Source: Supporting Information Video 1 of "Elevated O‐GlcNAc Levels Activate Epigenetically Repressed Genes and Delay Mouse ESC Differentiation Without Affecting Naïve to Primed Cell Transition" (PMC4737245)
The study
The authors ask how protein O-GlcNAcylation, a reversible sugar modification of serine and threonine residues, bears on differentiation of mouse embryonic stem cells. They raise it with GlcNAcstatin C (GNS, 1 µM), an inhibitor of the removing enzyme Oga, and compare with vehicle (DMSO).

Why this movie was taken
It is one of two videos cited for 46C cells during monolayer neural differentiation, which the paper does without feeders in serum-free medium. 46C cells express GFP from the endogenous Sox1 locus, so green cell signal reports Sox1, a marker of neural progenitors. The caption does not say whether this video is the DMSO or the GNS culture; being the first of the pair it may be the vehicle control, but this is unsure. Single panel: a transmitted-light view of the cells with green fluorescence overlaid. The printed clock runs from day 0, 0:00 to day 3, 17:35 in 48 frames, so roughly 1.9 h apart if evenly spaced. Scale bar 300 µm.

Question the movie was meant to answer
Does Sox1-GFP signal change in this culture over the filmed period, and if so when, where and in how much of the culture?

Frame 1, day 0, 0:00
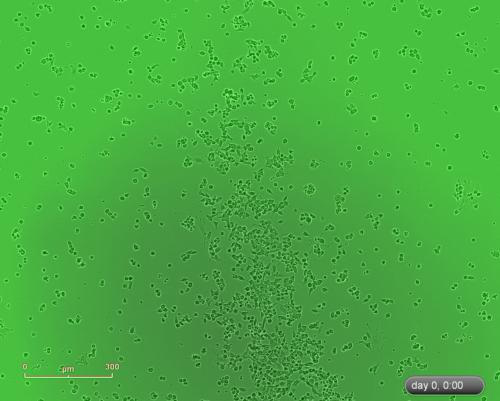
These mouse embryonic stem cells have been plated for monolayer neural differentiation and sit near the start of that path, mostly as separate cells or groups of a few. In culture, LIF with serum or BMP normally holds such cells pluripotent; without them, autocrine FGF4–Erk signalling helps them leave that state, pass through an epiblast-like stage and, over several days, become neuroepithelial progenitors that switch on Sox1. In 46C cells GFP is expressed from the Sox1 locus, so it should light up only cells that have taken that step, with some delay while GFP matures. The experiment asks whether O-GlcNAc, set by the transferase Ogt and removed by Oga, influences that exit; whether this culture received the Oga inhibitor is not known.

Many cells are still rounded, while others, especially in the crowded strip through the middle of the field, have spread into angular or spindle shapes, so attachment is under way. The strip probably reflects uneven seeding, and it gives its cells far more neighbours, and so more shared secreted signals, than the scattered ones. No cell stands out as Sox1-GFP positive: the signal is equally strong over bare substrate, so it is probably medium or illumination background, and weak early expression could be hidden beneath it.

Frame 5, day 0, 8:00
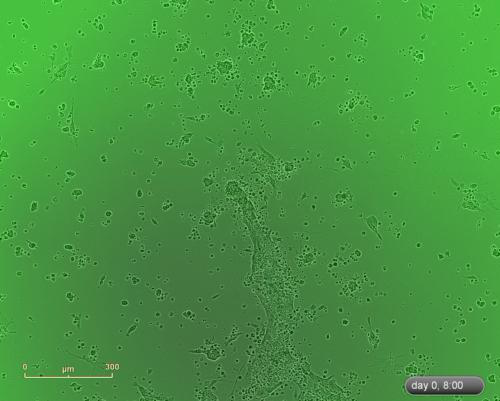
The embryonic stem cells are sorting into cohesive colonies, while others fail to establish themselves. By 2 h cells in the crowded strip are already drawing together, and by 6–8 h they form a narrower, continuous sheet whose outlines are hard to tell apart and whose border is smooth in places. E-cadherin junctions and actomyosin tension along the colony edge probably drive this, as in other mouse ES cultures. Isolated cells meet and gather into small clumps, so their migration adds to local density.

Small round bodies now surround many clumps and dot the strip. They are probably dying or detached cells and fragments, since cell death is common after serum and LIF withdrawal, though no death marker is present. A few large cells with long processes have spread among them; they could be carried-over feeder fibroblasts or flattened ES derivatives, and their shape alone does not make them neural.

No cells show distinct Sox1-GFP. The diffuse signal fades over bare substrate too, supporting a background origin.

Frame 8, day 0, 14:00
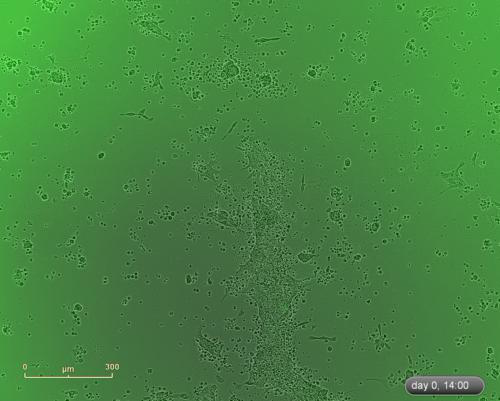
The culture is splitting into a spreading, cohesive sheet and a sparse periphery that is losing cells. The sheet loses its smooth border and rounded tip by 10–12 h, and its middle part widens from roughly 100 to 150 µm by 14 h, with ragged, protruding margins. The earlier drawing-in was therefore a passing phase, probably because adhesion to the substrate and lamellipodial crawling now outweigh tension along the edge. Division may add cells, but none can be resolved.

Among scattered cells, some compact clumps break up into loose patches of small round bodies, which fits apoptotic fragmentation after withdrawal of survival factors. Large flattened cells and slender spindles persist and change position between frames; one angular cell lies beside a patch of debris. Contacts and shared FGF4 may favour survival in the sheet, though round bodies cover it too.

The diffuse background keeps fading, and a trace of local signal, barely above it, appears in the lower sheet near one margin at 12:00 and 14:00. It is too weak and too early to call Sox1-GFP.

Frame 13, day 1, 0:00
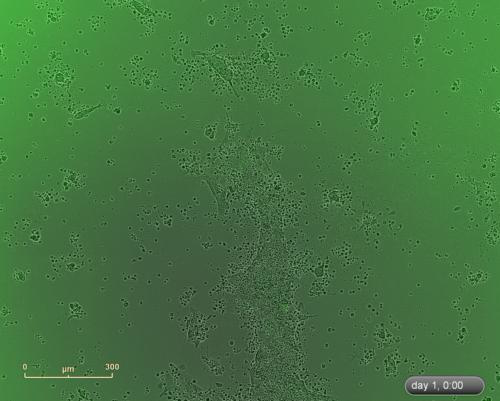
The sheet now contains the first credible candidate for Sox1-GFP expression: one small patch inside its dense lower part, near the margin, clear at 22:00 and still present at day 1, 0:00. From 14:00 to 18:00 it is only a trace, and it cannot be resolved at 20:00, so its signal is intermittent. This is early: in one study of unsupplemented 46C monolayers, almost no cells were GFP-positive by flow cytometry at 68 h (PMC2728515). The patch could hold a few cells already primed or differentiated at plating. An autofluorescent dying cell is also possible; persistence and spread to neighbours would favour Sox1. A fainter trace may be starting in the broad upper end at 0:00.

The sheet keeps broadening, especially at its upper end, through spreading and perhaps division, while round bodies increasingly crowd its margins. Beyond it, a compact clump persists until 20:00, then flattens, and by 0:00 it has stretched into an elongated body with long processes. Its cells probably spread on the substrate rather than died, although round bodies multiply around it. Cell loss and selective survival therefore probably continue alongside differentiation.

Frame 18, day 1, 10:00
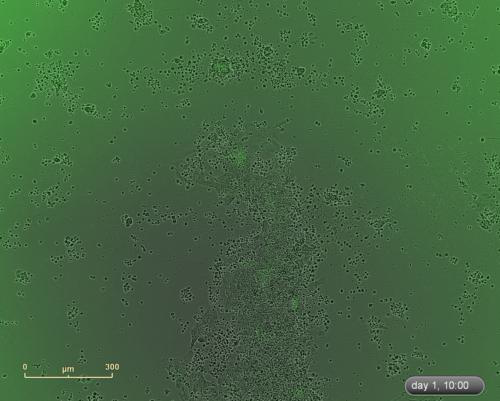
Small groups of cells at separate sites are probably beginning to commit to the neural lineage. The first Sox1-GFP patch persists near the sheet's margin. A second, hardly above background at 0:00–2:00 in the broad upper end, is clear by 4:00–6:00 and brighter by 10:00. A diffuse one appears in the mid-sheet from about 6:00, with a weak flanking patch at 8:00, and faint ones emerge lower in the sheet. Several separate, lasting sources make a single autofluorescent dying cell less likely, and the distance between them suggests independent onset rather than spread from one founder. Clonal division or shared FGF and Notch signals could enlarge each group, but single cells cannot be followed. Most of the sheet remains without resolvable signal.

The lower sheet widens markedly and meets the neighbouring flat group by 8:00–10:00, through spreading and probably proliferation, although loose bodies blur its exact edge.

Outside it, the stretched colony pulls back into a compact clump by 2:00 and shows weak signal by about 8:00, possibly Sox1-GFP or autofluorescence. The same cells can therefore spread and re-compact within hours.

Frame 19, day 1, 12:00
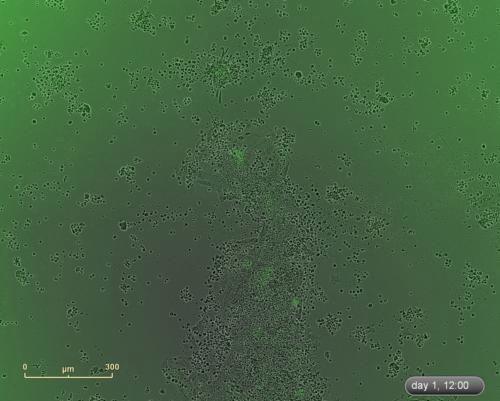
More cells in the sheet are probably switching on Sox1, still in small, separate groups. The mid-sheet Sox1-GFP patch, diffuse at 10:00, is more distinct, and so is the weaker patch beside it, toward the sheet's edge. The patch in the broad upper end brightens, faint patches persist lower in the sheet, and the one near the lower margin becomes more compact, perhaps because its cells rounded or drew together. A second patch so near an older one could reflect local signalling, related cells or migration; two hours is too short to tell, and slow GFP maturation means Sox1 transcription probably began hours earlier. Most of the sheet still has no resolvable signal.

Outside it, the weakly fluorescent clump sends out long, straight processes again, spanning nearly 200 µm. This supports the same cells alternately stretching and compacting, probably through cytoskeletal remodelling rather than neurite growth, since neurons would be unlikely this early.

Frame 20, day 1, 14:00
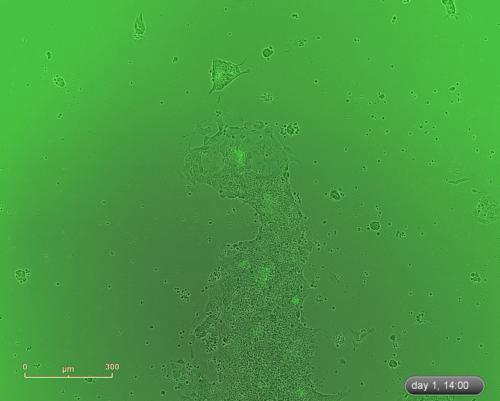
The culture has abruptly lost most of its loose round bodies, while the attached cells remain. Dying cells could not all be cleared this fast, and the diffuse background jumps over bare substrate too, so this was almost certainly a medium change, not a surge of death or Sox1. Fresh medium fluoresces, probably partly from riboflavin, which emits in GFP's range (PMC1884171) and whose bleaching may explain the earlier fade.

The living sheet is now visible as an epithelium-like layer with thin, spread cells at its upper end and a smooth concave bay on one flank, where an edge under actomyosin tension could span the gap. Its middle part measures roughly 300 µm across, about three times its width at day 0, 8:00, even without the loose bodies. The attached cells have therefore truly spread and probably multiplied.

The Sox1-GFP patches stay in place, including faint ones lower in the sheet, so their source is attached cells, which weakens the dying-cell explanation. The isolated clump with processes proves to be a flat, angular body about 120 µm across, probably a small colony, still with weak signal.

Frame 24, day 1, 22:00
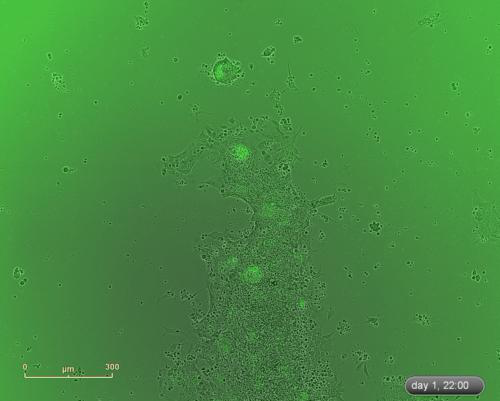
Sox1-expressing cells are gathering into compact, rounded groups as more sites join them. The mid-sheet Sox1-GFP patch, ragged at 14:00, becomes a disc about 65 µm across by 20:00, and the upper patch also rounds and brightens. A third group in the sheet's neck, only a trace at 14:00, becomes distinct by 18:00–20:00, with faint ones lower down. The background is fading meanwhile, yet the groups' contrast rises by more than half, so rising GFP is the likelier cause. Stronger adhesion among committed cells, apical constriction or local division could round the groups; these may be early neuroepithelial clusters, but no rosette lumen can be resolved. The small patch near the margin stays small, so groups are not all growing alike, and most of the sheet remains without clear signal.

The isolated colony pulls in its processes between 16:00 and 18:00 and domes up, its signal concentrated on one side, which makes Sox1-GFP more plausible there. Round bodies build up again along the sheet and colony, so cell loss probably continues after the medium change.

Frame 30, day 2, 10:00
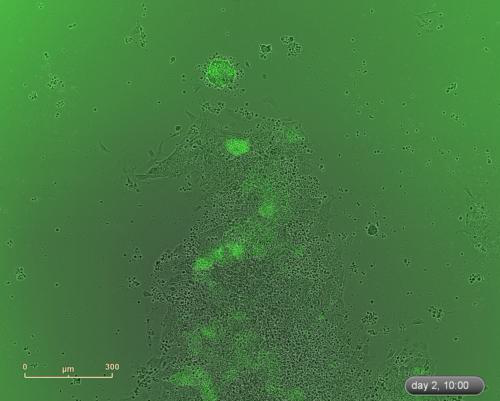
Neural commitment is now broadening while the sheet reshapes around it. More Sox1-GFP groups appear in the lower sheet, including an elongated band from about 4:00, and a weak patch arises on the upper end's far flank. The upper group becomes brighter and more compact. The isolated colony's signal spreads from one side across most of it, so Sox1 probably can switch on without contact with the sheet. Much of the sheet still lacks clear signal.

The mid-sheet disc opens into a ring by 4:00, stretches by 8:00, and by 10:00 its cells form a row of clumps with the neighbouring group. The ring could be a rosette-like cluster around a lumen, a GFP-negative core or a domed mound; its short life argues against a stable rosette. The group also shifts nearly 100 µm toward the bay, which fills as the sheet widens. Proliferation and collective crawling probably drive this flow, though round bodies blur the edge.

The small patch near the margin drifts outward and loses about half its signal by 6:00 while the other groups brighten. It is therefore an insecure first Sox1 site: its cells may have lost expression, dispersed or died.

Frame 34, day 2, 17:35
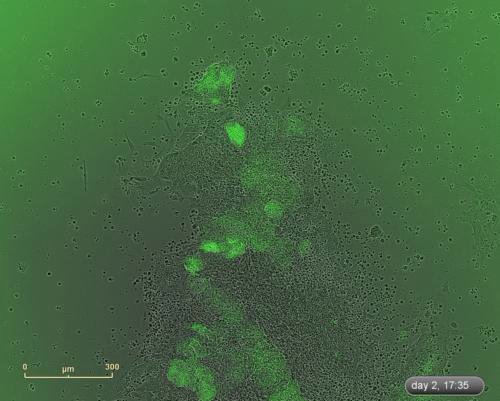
Sox1 expression is now spreading from small groups into broad, connected domains of the sheet. A weak Sox1-GFP field widens through the neck around the older compact groups, and a diagonal band emerges by 12:00–14:00, linking the mid-sheet clumps to growing lower patches. A separate group beside the lower sheet gains its own small patch by 12:00. Such coordinated, gradual onset fits many neighbouring cells reaching neural competence together, perhaps helped by shared FGF or Notch signals, as well as division of positive cells. The positive area roughly doubles in this interval. The compact groups may look brighter partly because their cells are stacked. A large, dense part of the lower sheet stays without clear signal, so crowding alone does not set commitment; those cells may be delayed, still pluripotent or non-neural.

The isolated colony keeps its dome until 14:00, then by 16:00 flattens and spreads toward the sheet with a small positive patch beside it. Its cells remain Sox1-GFP positive, so loosening does not mean loss of identity. Loose bodies also multiply over bare substrate, suggesting continued shedding or death.

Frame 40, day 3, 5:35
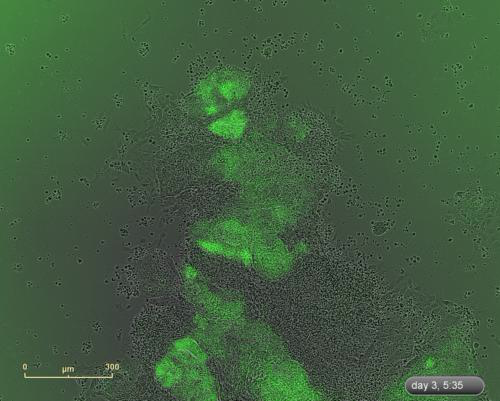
Sox1 expression is consolidating into nearly continuous domains with increasingly sharp borders. The neck, mid-sheet and lower bands gain Sox1-GFP gradually while the background fades, consistent with more cells committing and reporter accumulating in those already positive. Another domain enlarges in the separate group beside the lower sheet. The dense negative region persists directly against positive cells, so a freely diffusing signal alone is a poor explanation; differential adhesion or inherited state could keep the populations apart.

The mid-sheet clumps merge into a straight, bright bar by 23:35, along the border with negative cells. Compression between growing domains, or a folded, thicker edge, could produce this shape. In the lower sheet, positive cells form lobes divided by curved seams, suggesting epithelial folding, though no lumen is resolved.

The once-isolated colony is joined to the sheet by a continuous layer of cells by about 23:35, and it rounds up again with bright internal clusters. The upper compact group broadens and, by 5:35, flattens against it. A narrow dark gap between the two holds cells with little or no Sox1-GFP rather than bare substrate, so the colony has met the sheet while the two positive groups stay distinct.

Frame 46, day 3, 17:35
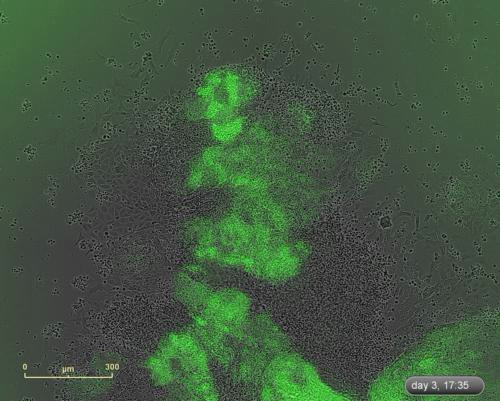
Sox1 commitment continues to fill in established domains while the Sox1-negative cells persist beside them. Sox1-GFP rises gradually through the neck until neck and mid-sheet form one strong domain, as expected from new commitment, division and reporter build-up together. The neighbouring group expands most in proportion, about fivefold in positive area, its positive cells advancing behind a smooth, convex front, probably by proliferation and collective movement. Faint new patches on the sheet's thin flanks, from about 9:35 on one side, suggest that onset is still continuing.

The bright bar breaks into clumps by about 9:35 and blends into its domain, so it was a temporary thickening or fold, not a lasting boundary. The dark strip below the once-isolated colony largely fills with weaker signal by 17:35, suggesting the two positive groups are joining, though overlap is possible. That colony and some lower domains now have dimmer centres, perhaps rosette-like, but no lumen is resolved.

Flat, elongated negative cells spread outward along the flank, possibly a non-neural population. Neural induction is thus widespread but incomplete; this culture alone says nothing about O-GlcNAc's effect.

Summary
Mouse ES cells leaving pluripotency must survive, attach and pass through an epiblast-like stage before switching on Sox1, which here drives GFP. Over the first day, plated cells gathered into a cohesive strip while many scattered cells broke into round bodies, probably dying without serum survival factors. The attached strip then widened about threefold, to roughly 300 µm, by day 1, 14:00, when a probable medium change cleared loose bodies. The first candidate Sox1-GFP patch flickered near background from day 0, 12:00 and was clear at 22:00, but later dimmed. Firmer groups arose at separate sites between day 1, 0:00 and 14:00 and stayed in place through the medium change. They rounded up by day 1, 22:00, then moved and deformed as the sheet widened. Through day 2, weaker signal spread around them into connected domains, and by day 3, 17:35 broad positive domains lay beside persistent negative cells. New commitment, division of positive cells and GFP build-up probably all contributed; the movie cannot separate them. An isolated colony turned positive on its own and met the sheet around the end of day 2.

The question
Yes, Sox1-GFP rises in this culture. No cell is distinctly positive at day 0, 0:00; a small candidate patch is present at day 1, 0:00; several patches at day 1, 14:00. The area clearly above background grows from about 0.004 mm² then to 0.08 mm² at day 2, 10:00, 0.32 mm² at day 3, 5:35 and 0.48 mm² at day 3, 17:35. Signal arises at scattered sites within the sheet, in the isolated colony and in the neighbouring group, and ends in roughly 35–45% of the attached area. Timing and place are answered clearly for this field. The fraction is answered only partly: cells are unresolved, uneven background may hide weak onset, and GFP lags transcription. The paired video, on the same clock, also turns positive at scattered sites but reaches only about 0.14 mm², roughly 14–18% of its attached area. That contrast would fit a treatment effect, but the captions do not say which culture received the inhibitor, each is a single field, and the attached areas differ, so O-GlcNAc's effect is not settled here.

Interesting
First, a dense Sox1-negative territory persists directly against positive domains from day 2 to the end. It could hold delayed, still pluripotent or non-neural cells, kept apart by inherited state or differential adhesion. In other mouse ES cultures, keeping E-cadherin high holds back differentiation (PMC3865744), so adhesion could also be a cause. I am confident of the pattern, not the cause. Staining for Oct4, Nanog, Brachyury and E- and N-cadherin, with clonal labelling, would test this.

Second, the isolated colony repeatedly stretched, compacted and flattened while gaining and keeping Sox1-GFP. Commitment may therefore need neither contact with the sheet nor a fixed shape. I am moderately confident; secreted signals from the sheet remain possible. Micropatterned single colonies, with blebbistatin or FGF-receptor inhibition, would test shape and signalling separately.

Third, late domains have dimmer centres and curved seams, which could mean neural rosettes, folds or stacked cells. My confidence is low, because the earlier ring was short-lived and no lumen is resolved. Confocal imaging of ZO-1, aPKC and N-cadherin would decide.

